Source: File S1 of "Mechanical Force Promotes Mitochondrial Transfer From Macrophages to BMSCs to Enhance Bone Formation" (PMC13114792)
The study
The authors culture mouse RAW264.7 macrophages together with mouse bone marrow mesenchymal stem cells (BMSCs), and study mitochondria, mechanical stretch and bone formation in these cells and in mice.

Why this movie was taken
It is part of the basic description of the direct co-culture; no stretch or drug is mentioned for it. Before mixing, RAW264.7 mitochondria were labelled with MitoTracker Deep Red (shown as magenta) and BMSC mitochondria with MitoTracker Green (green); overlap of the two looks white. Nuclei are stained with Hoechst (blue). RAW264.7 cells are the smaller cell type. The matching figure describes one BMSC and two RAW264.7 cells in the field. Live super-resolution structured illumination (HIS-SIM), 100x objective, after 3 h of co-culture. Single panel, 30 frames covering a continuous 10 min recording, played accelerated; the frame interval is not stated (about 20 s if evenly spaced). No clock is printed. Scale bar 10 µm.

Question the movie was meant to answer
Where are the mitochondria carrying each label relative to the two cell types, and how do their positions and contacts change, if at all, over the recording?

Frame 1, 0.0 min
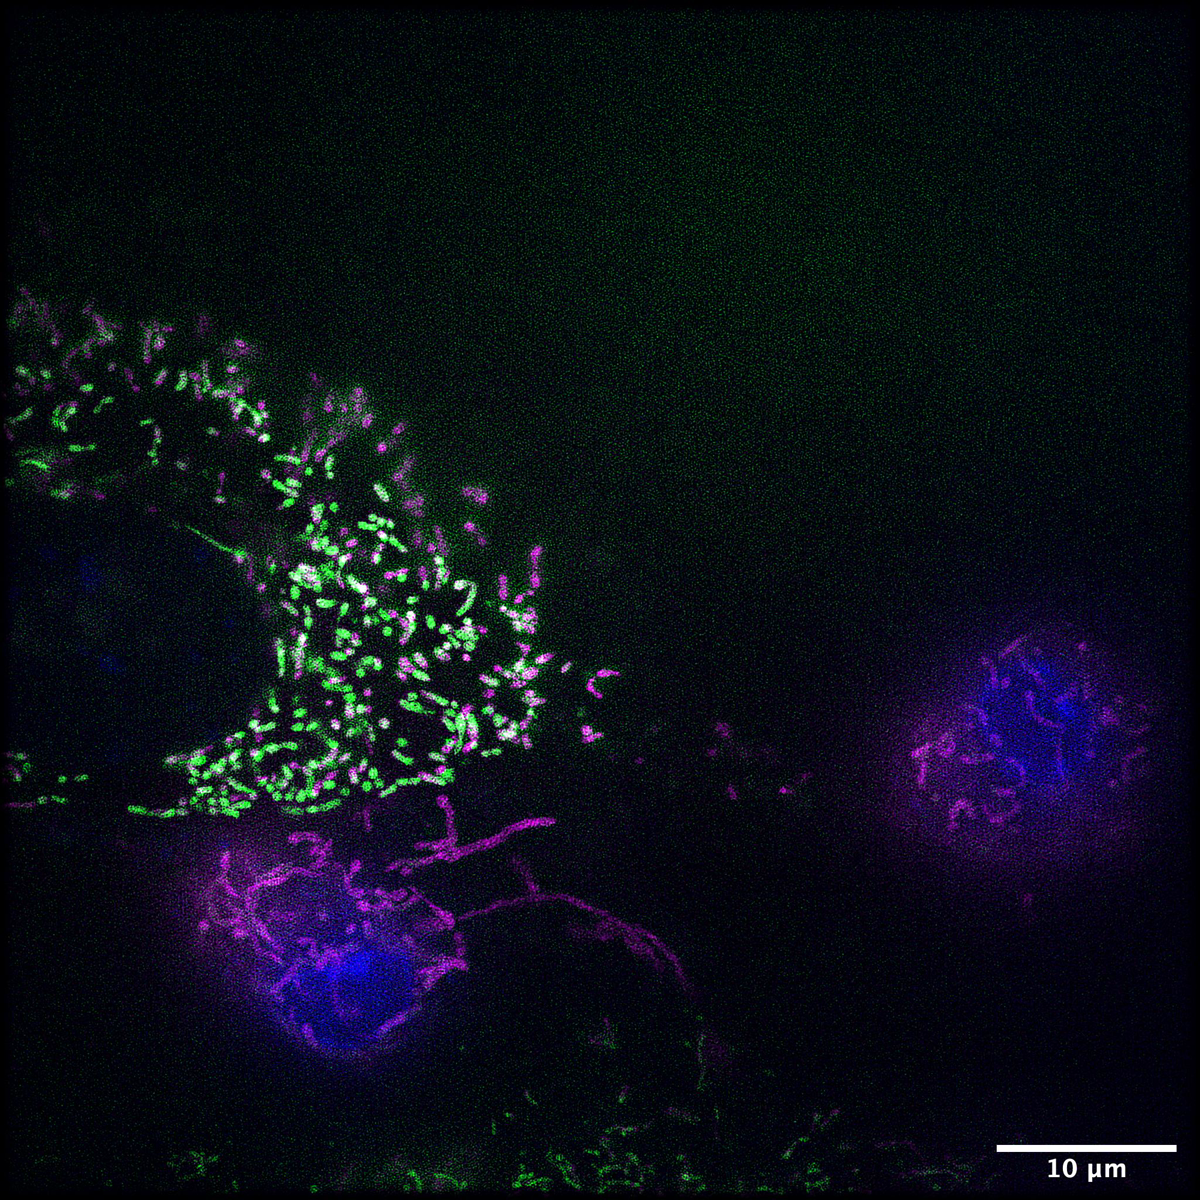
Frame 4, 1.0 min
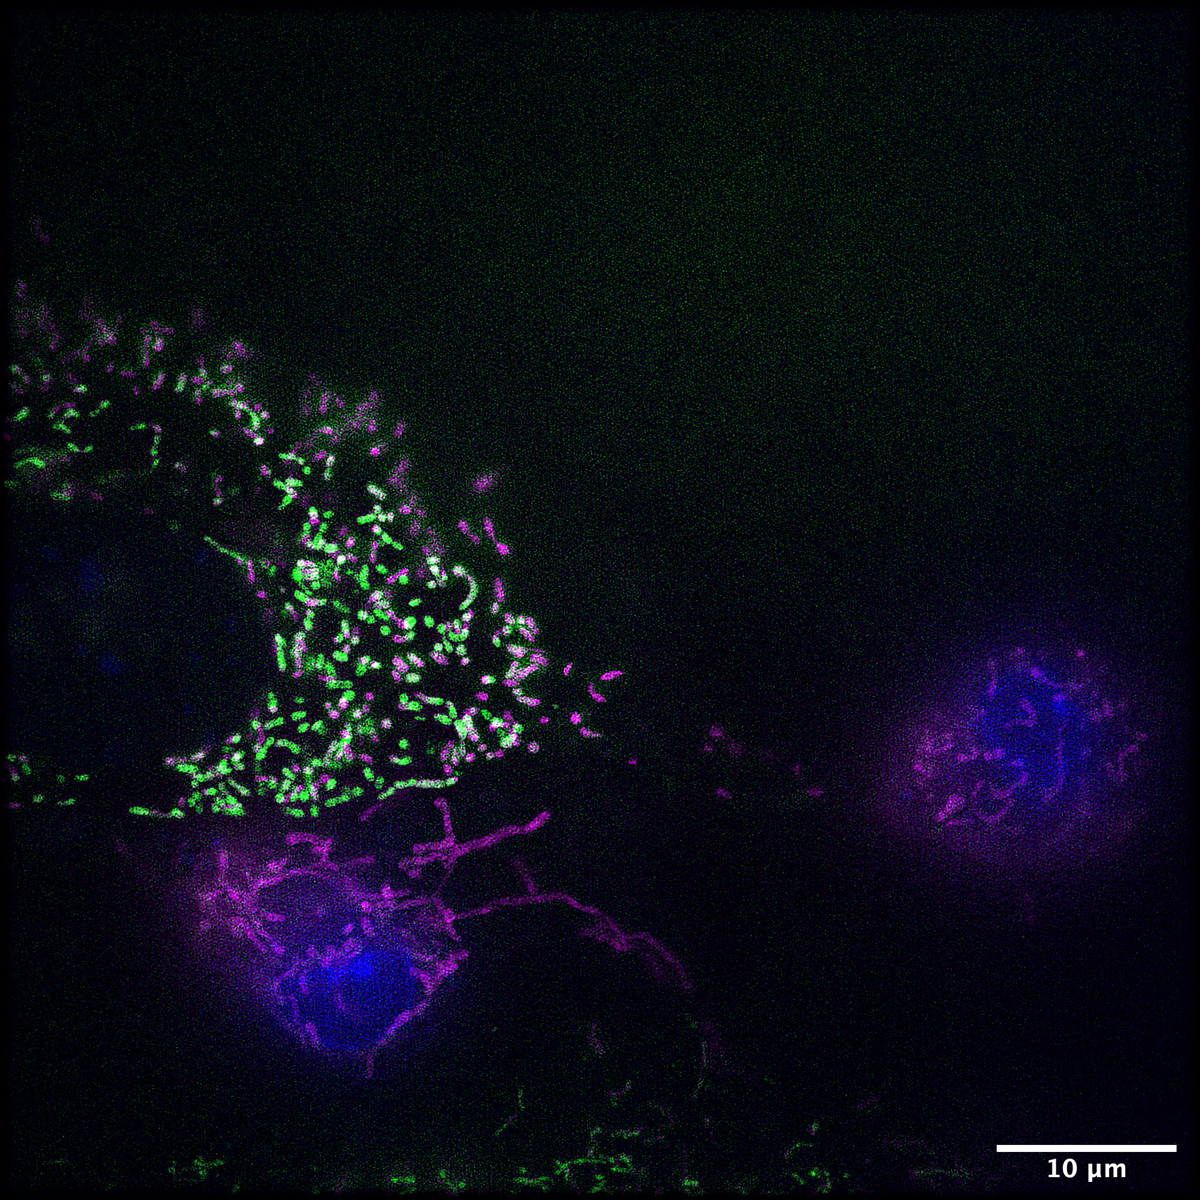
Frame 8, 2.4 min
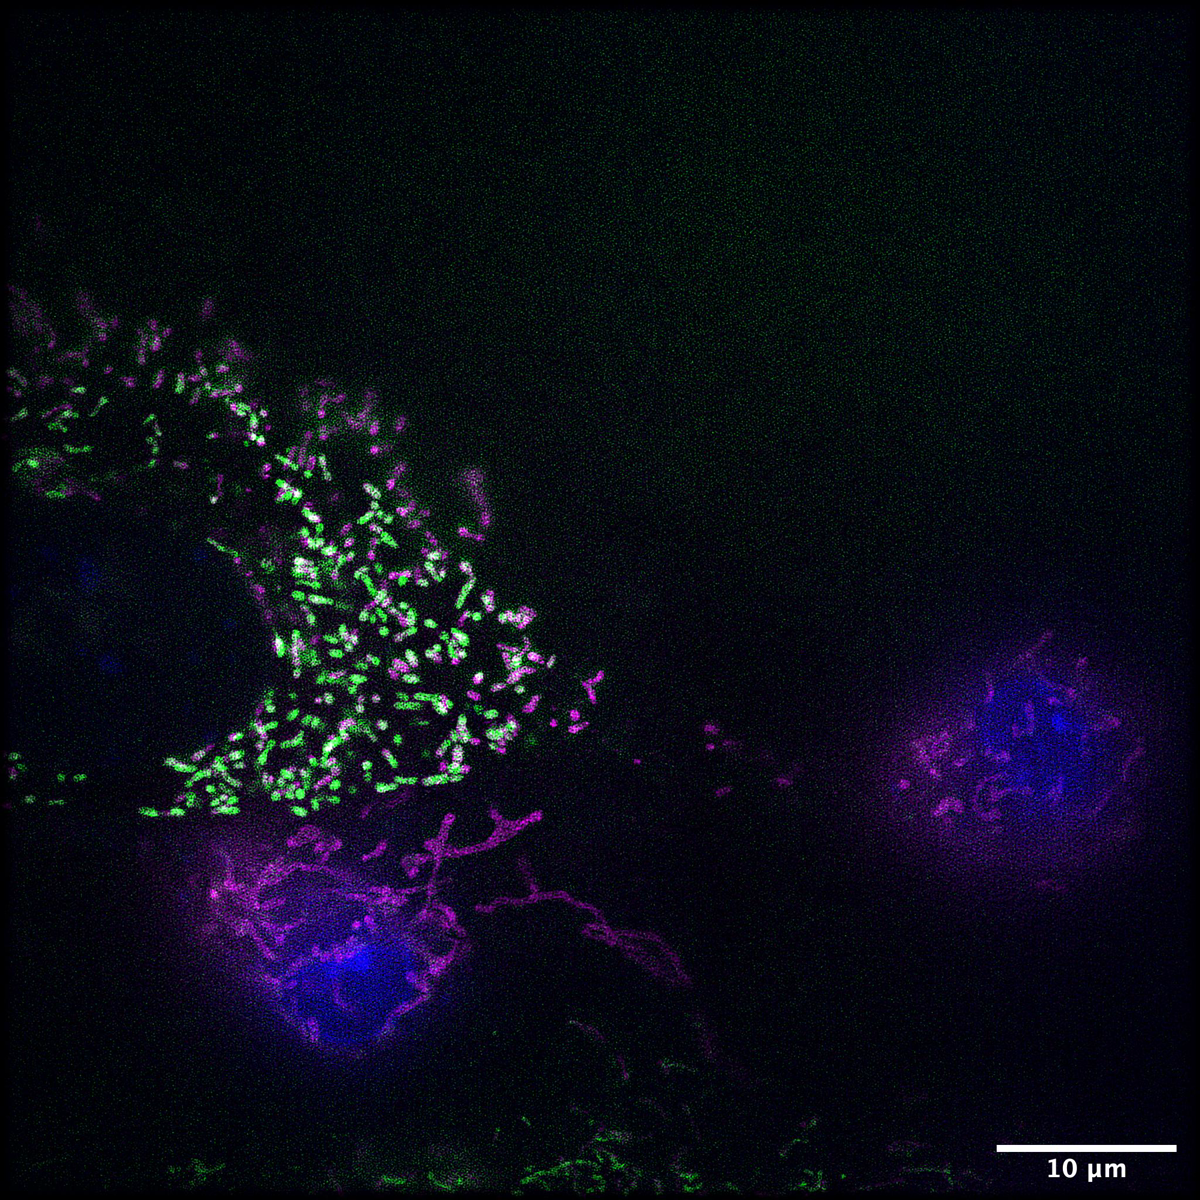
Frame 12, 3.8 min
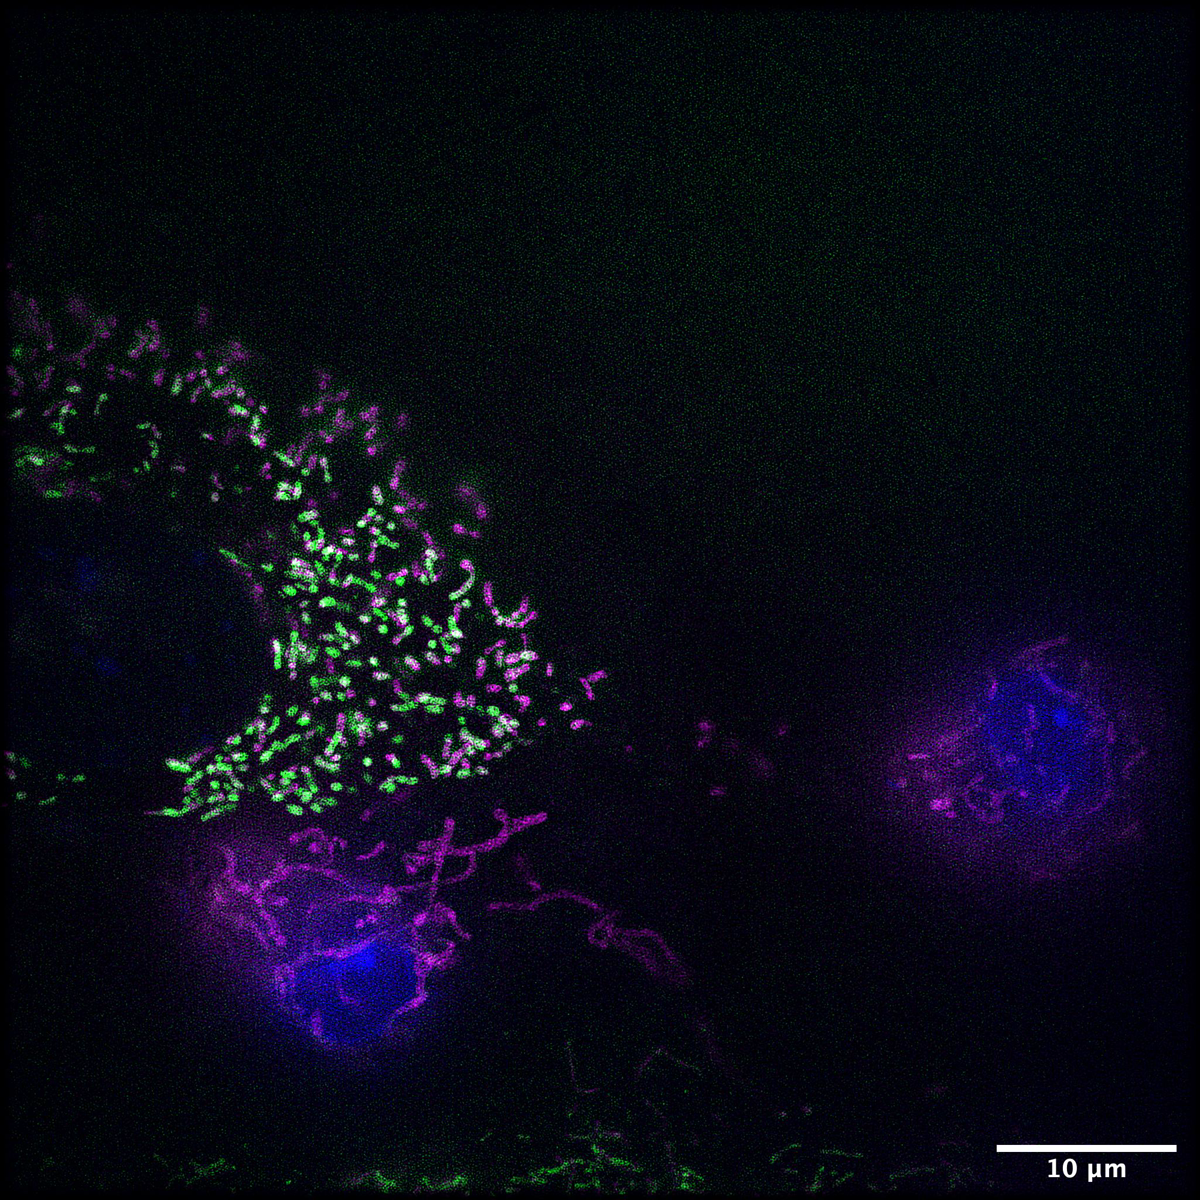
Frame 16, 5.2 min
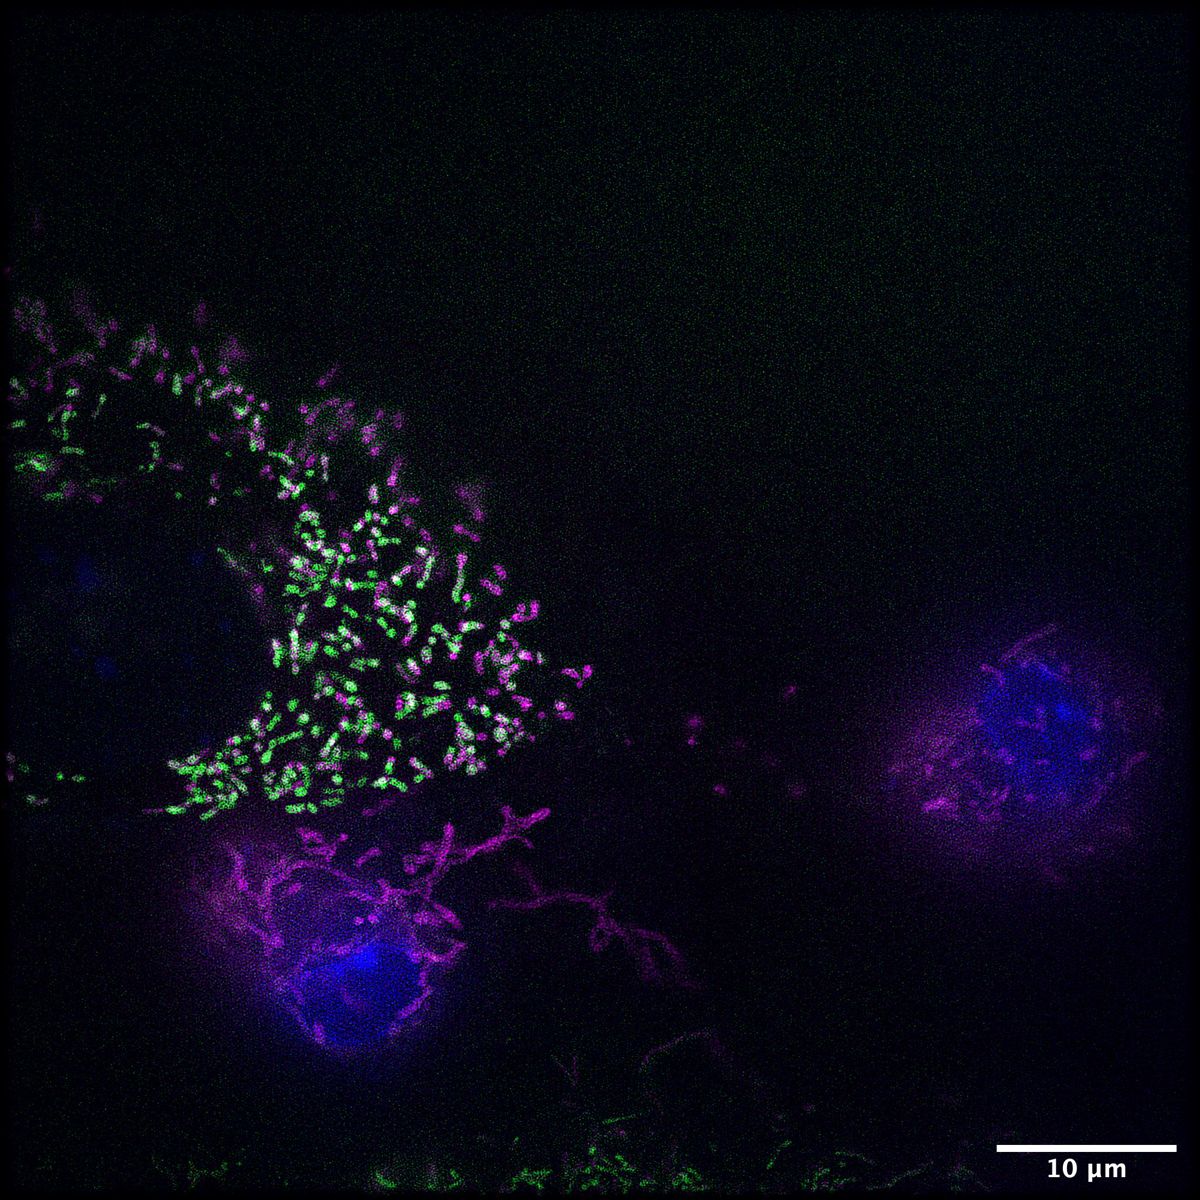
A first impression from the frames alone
BMSC mitochondria closest to the touching macrophage are among the least Deep Red-rich. In the frames, rods along the BMSC border next to the nearer macrophage's body, and the short row under the BMSC nucleus, stay mostly MitoTracker Green or double-labelled. Deep Red-rich pieces lie instead at the free outer margin, away from that cell, from the first frame to the last. If Deep Red mainly entered through this contact and stayed near its entry site, the reverse would be expected. Three hours may be enough for mixing, delivery may come from elsewhere, or leaked dye may load mitochondria by local state rather than by distance to a donor. That choice is inference.

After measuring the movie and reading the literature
Uneven green focus partly mimics a dye gradient
In one stem cell, mitochondria at the free edge look richer in macrophage dye than those beside the macrophage, but the macrophage dye is about equally bright in both places and the edge mitochondria also carry the green label, blurred, so much of the pattern can come from uneven focus and fading of green.

The question was whether stem cell (BMSC) mitochondria beside the touching macrophage hold less macrophage dye than those at the free edge, and whether that argues against entry at the contact. Two limits come first: this is one cell in one movie, and without a z-stack or bead calibration the optical cause cannot be proved.

The colours are as described. The red share is lower at the contact than in the outer 2.5 µm of free margin in 7 of 7 measured frames (0.40 against 0.61 in the first). Against the rest of the interior the contact is only slightly low (0.40 against 0.46), and against equally sharp objects the difference is significant in 1 of 7 frames. The unusual group is the edge.

The edge differs mainly in green. Deep Red brightness is similar at contact, edge and interior (77, 82, 86), while green is less than half as bright at the edge as at the contact. Viewed alone, green there is a haze around places where Deep Red shows rods. Yet green is present: 260 of 261 Deep Red-rich edge detections exceed the median of nearby control points, and 220 exceed the 95th percentile. At the tip, blurring red improves its match to green and the reverse does not. Green also fades during the movie. So the magenta edge rods are, as a group, double-labelled with blurred green.

How much this explains is less certain. Blurring only green in the sharp interior turns it more magenta, as predicted, but the 4 px blur measured at the tip reproduces 62%, 56% and 44% of the difference in frames 1, 15 and 30; stronger blur is needed for all of it. The upper margin shows little blur benefit, and a low-pass difference remains. A modest true excess at the edge is therefore not excluded. In a figure cell from the same paper the edge looks greener than the interior (Fig 5D, a check, by eye), so a general edge enrichment is doubtful.

What survives is a narrow negative: in this cell Deep Red does not peak at the contact. After three hours, mixing, delivery from elsewhere or free dye could all give this. Free dye is documented in other systems (PMC13030966; PMC10917768), not shown here.

The paper presents the field as transfer and integration and magnifies the contact; I found no positional analysis. Counting magenta versus white mitochondria in such images would need z-stacks, calibrated channels and early frames.

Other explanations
1. A real relative excess of Deep Red over Green at the edge, from local membrane potential or lower Green loading (about 20%). For: residual low-pass difference; measured blur explains only about half. Against: Deep Red itself is not brighter at the edge; frame-1 region-integrated share is upper margin 0.44, mid 0.43, contact 0.50, tip 0.55 (macrophage haze raises the contact value and green haze in the background box biases green). By eye, Fig 5D Ctrl Si-NC shows whiter interior and greener edge, the reverse.
2. Delivery from elsewhere, such as the second macrophage and puncta in the gap (about 6%). For: the tip faces it. Against: the upper margin, facing no macrophage, looks alike.
3. Entry at the touching macrophage with local retention (about 4%). Against: contact share below the other interior mean in 7 of 7 frames. Three hours of mixing could erase a peak, so entry there is not excluded.
4. Green-to-red bleed-through as sole source of contact red: unlikely; contact green falls 74.6 to 45.9 while red goes 24.2 to 20.9, and in the bottom green cell 28.5 to 15.9 against 7.2 to 5.5. A partial share cannot be excluded. Red-to-green bleed is negligible (macrophage 1 region-mean green about 0), so it does not explain green at the edge rods.
5. Lateral misregistration or repeated frames: rejected.

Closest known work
Nearest for the artefact: PMC5954143 (passages read): axial chromatic shift can mislead multicolour comparisons; a 0.002 change in oil refractive index moved it by up to about 130 nm. Same class of error; not dye-transfer images.
Nearest for the biology: PMC9896036 (passages read): same label pair, macrophages to MSCs, 0-24 h, only partly inhibited across a transwell; no distance analysis found.
PMC13030966 (passages read): MitoTracker dyes, including Deep Red and Green, reach neurons without mitochondria and colocalise with recipient mitochondria; no positional map.
PMC10917768 (passages read): MitoTracker Red transfer is not equal to mitochondrial transfer, including from macrophages; contact-dependent there.
PMC8301041 (passages read): real perinuclear-to-peripheral protein and potential gradients exist; no dye transfer.
Left as new: only that in this one cell Deep Red does not peak at the contact, and that the apparent edge enrichment is confounded by green focus.

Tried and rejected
Lateral channel shift: 0-1 px in five windows, three frames. Repeated frames: printed differences all above 8 grey levels, no duplicate flagged. Green saturation: at most 3.1% of pixels in the regions, and it would work against the pattern. Bleed-through as sole cause. First blur test returned nothing; rerun. Focus as a complete explanation: not demonstrated, since measured blur reproduces only 44-62% of the gradient. Searches for positional maps of transferred dye found none.

